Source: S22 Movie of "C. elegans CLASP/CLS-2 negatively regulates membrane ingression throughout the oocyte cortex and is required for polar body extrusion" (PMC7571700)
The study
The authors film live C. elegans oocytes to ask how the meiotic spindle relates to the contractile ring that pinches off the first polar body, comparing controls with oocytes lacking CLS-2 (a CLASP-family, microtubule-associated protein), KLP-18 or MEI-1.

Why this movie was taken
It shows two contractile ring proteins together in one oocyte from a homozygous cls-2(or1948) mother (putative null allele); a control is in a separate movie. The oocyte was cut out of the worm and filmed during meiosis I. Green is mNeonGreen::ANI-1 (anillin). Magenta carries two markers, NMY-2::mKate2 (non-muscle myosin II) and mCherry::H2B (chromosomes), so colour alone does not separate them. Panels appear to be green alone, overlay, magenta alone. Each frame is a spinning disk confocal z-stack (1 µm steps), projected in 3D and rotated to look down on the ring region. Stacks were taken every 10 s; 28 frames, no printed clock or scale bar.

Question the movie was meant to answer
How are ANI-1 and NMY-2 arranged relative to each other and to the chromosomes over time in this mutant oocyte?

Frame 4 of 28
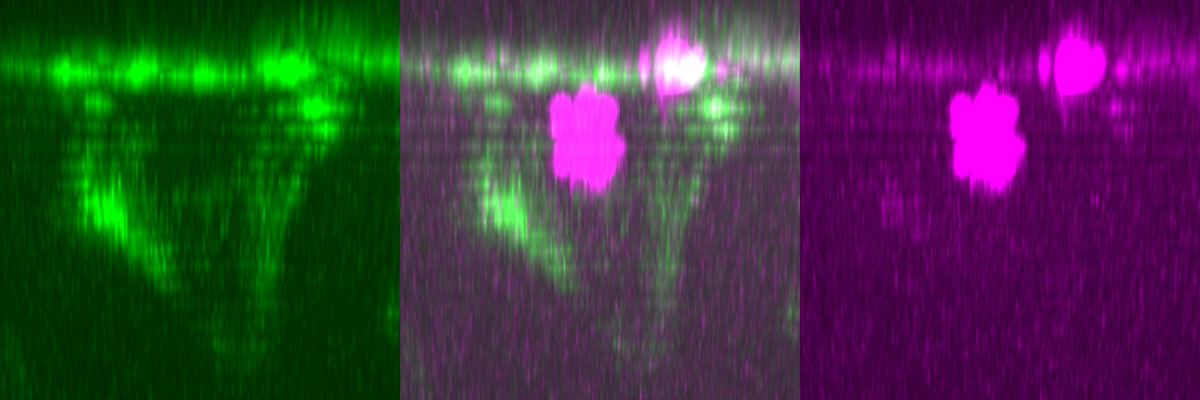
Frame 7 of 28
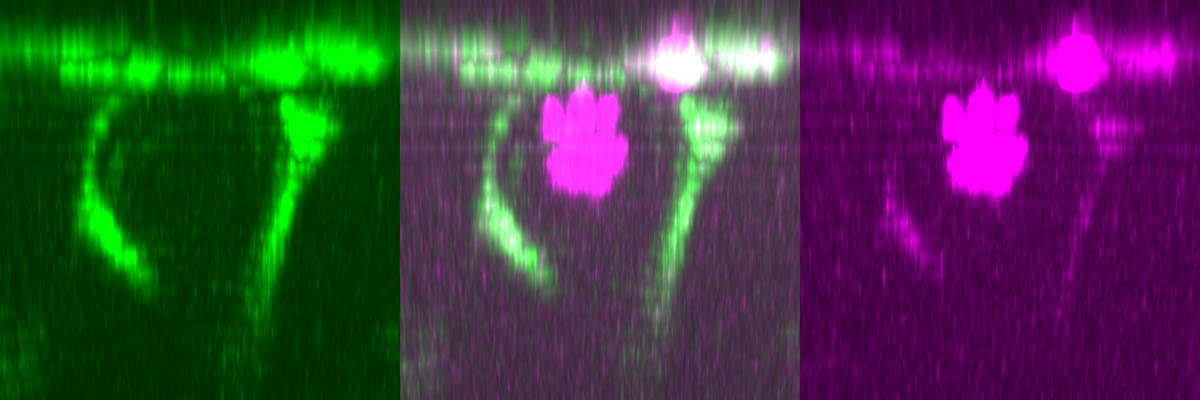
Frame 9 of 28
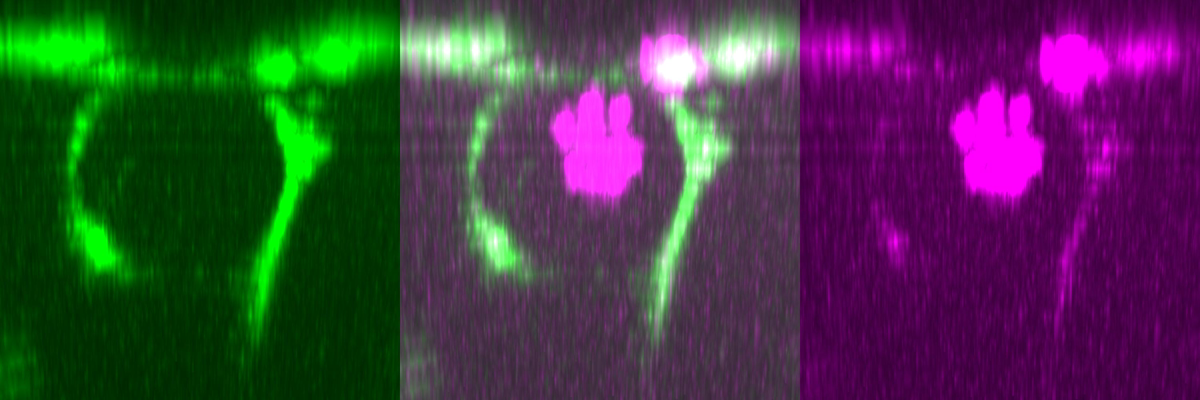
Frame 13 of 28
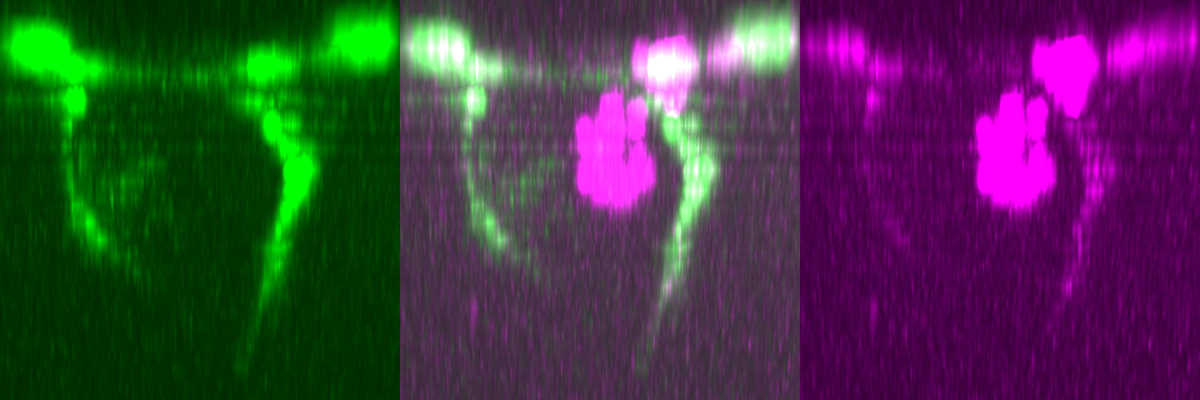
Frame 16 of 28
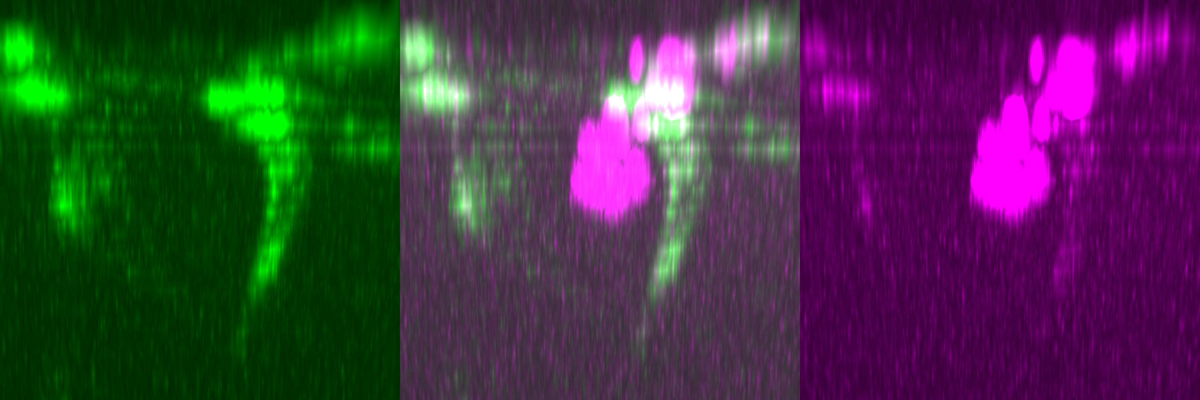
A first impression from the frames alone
ANI-1 forms a discrete ball on the small chromosome mass, then leaves it as ANI-1 appears on the larger mass. Seen: ANI-1 overlaps the small mass from the first frames and becomes a compact round ball there by frames 9-12, separated by a notch from the bright band beyond it. The larger mass carries almost no ANI-1 at that time, so chromatin brightness leaking into the ANI-1 channel is unlikely. The ANI-1 slides to the interface side in frames 14-20 and is mostly gone from the small mass by frame 25, while ANI-1 rises on the larger mass from frame 23. Inference: closeness to the cortex, or a local chromatin or spindle signal, may determine which mass recruits ANI-1, with a late switch between them. The ball could also be a cortical bleb or partial protrusion around the small mass seen in projection.

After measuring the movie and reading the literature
Anillin ball over small DNA body: probably overlap
In one mutant worm egg a bright ball of the division-ring protein anillin lies over a small DNA-marked body for over a minute, but it later slides off and fades as anillin is lost across the egg surface, so it is more likely a ring junction seen in line with that body than a protein attached to it.

During polar body formation the oocyte cortex carries anillin and myosin patches, and a ring forms within that layer. In cls-2 mutants the ring is partial and fails. The question is whether a ball of anillin in one oocyte is recruited by a small chromosome mass and then handed to a larger one.

What cannot be tested comes first: the movie is a projection, with no raw planes and no membrane marker, and none of the five other movies opened has a second H2B mass next to an ANI-1 ring. So contact between ball and mass is neither shown nor excluded.

The ball exists. A compact green blob overlaps the small mass in frames 9-13. The larger mass is dark in green until frame 14, so leak does not explain it. Clipping exaggerates its roundness.

Evidence on attachment is mixed. In frames 4-13 the ball stays near the small mass centre and follows its slight drift (r=0.84), while the middle of the right ring limb moves the other way. The small-mass window is also the brightest along the band in six of the first seven frames. These results favour a real association. But the near end of the limb moves with the ball, and from frame 13 ball and limb both leave a nearly stationary mass. The left limb makes an equally bright bead at its cortical junction with no chromatin mass. In the one other cls-2 ANI-1 ring movie a node also forms at the limb foot, and a separate histone body has only background green, though away from the ring.

The handover fails on timing. Anillin vanishes over the whole field at frames 24-25, as the paper plots for the cortex in five cls-2 oocytes. Overlap on the larger mass starts at frames 15-17, when the node slides over it. The later focus there matches 3 of 3 oocytes in S26 and about 7 of 9 rows of S18 Fig.

The small mass may be an adhering sperm or other outside nucleus, since H2B dots surround these dissected oocytes. This is inference; its position relative to the band differs by less than one z-step.

Fig 5B shows this same oocyte, with the overlap unlabelled. In mouse eggs, sperm chromatin or DNA beads induce cortical actomyosin, which makes recruitment conceivable, but nothing here shows it. I judge a ring-cortex node seen in projection most likely (about 65%), leaving real contact without a chromatin signal at about 18% and recruitment at about 12%. Recruitment followed by a switch is not supported.

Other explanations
1. Real contact with cortex: a bleb, ingression or cortical patch gathered around the small body without a chromatin signal (about 18%). For: node stays with the mass in frames 4-13; cls-2 oocytes furrow more (Fig 6B). Against: no direct evidence; no membrane marker.
2. Real ANI-1 recruitment by a displaced oocyte chromosome cluster (about 12%). For: same co-movement, and the small-mass window is brightest along the band in 6 of the first 7 frames. Against: node then slides off; comparable bead on the left without chromatin; the paper describes a single cluster.
3. Handover of ANI-1 from small to large mass (below 3%, not added to the total because it needs rival 2). Against: field-wide loss at the same time; overlap with the large mass at frames 15-17 comes before the loss.
4. Channel leak or autofluorescence (about 5%). For: small-mass window stays brighter than most of the band in frames 24-28, and the small mass is green from frame 1. Against: dark large mass, and green falls to 19 while magenta remains clipped.

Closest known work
Nearest: PMC7571700 (opened, passages and figures): the same oocyte and markers; ring, cortical patches and their late loss are reported; ball on the small mass not discussed. PMC2746308 (opened by keyword): in mouse eggs sperm chromatin or DNA beads induce a cortical actomyosin structure; same idea of chromatin signalling to cortex, but mouse, no anillin in the passages read, and DNA known to be inside the egg. PMC10569601 (opened by keyword): C. elegans meiosis I cortex; anillin only in a reference title. PMC3179692 and PMC3325936: search openings only. What would be left as new is anillin gathering at a small second chromatin mass in C. elegans, and this is not shown.

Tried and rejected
Leak as the source of the ball: rejected by the dark larger mass. Permanent attachment to the small mass: rejected by frames 14-21. Handover: rejected by timing. My own claim that the node follows the limb throughout: withdrawn; it fails in frames 4-13 for the mid-limb, and the node-limb r=0.80 in a check used selected frames 10 and 13-20. My earlier 'all' S18 Fig oocytes: corrected to about 7 of 9. The outer position of the mass: downgraded, below one z-step. NMY-2 in the ball and chromosome counts: not measurable, saturated. Masses merge at frames 18-20, and node positions after frame 21 were not used.

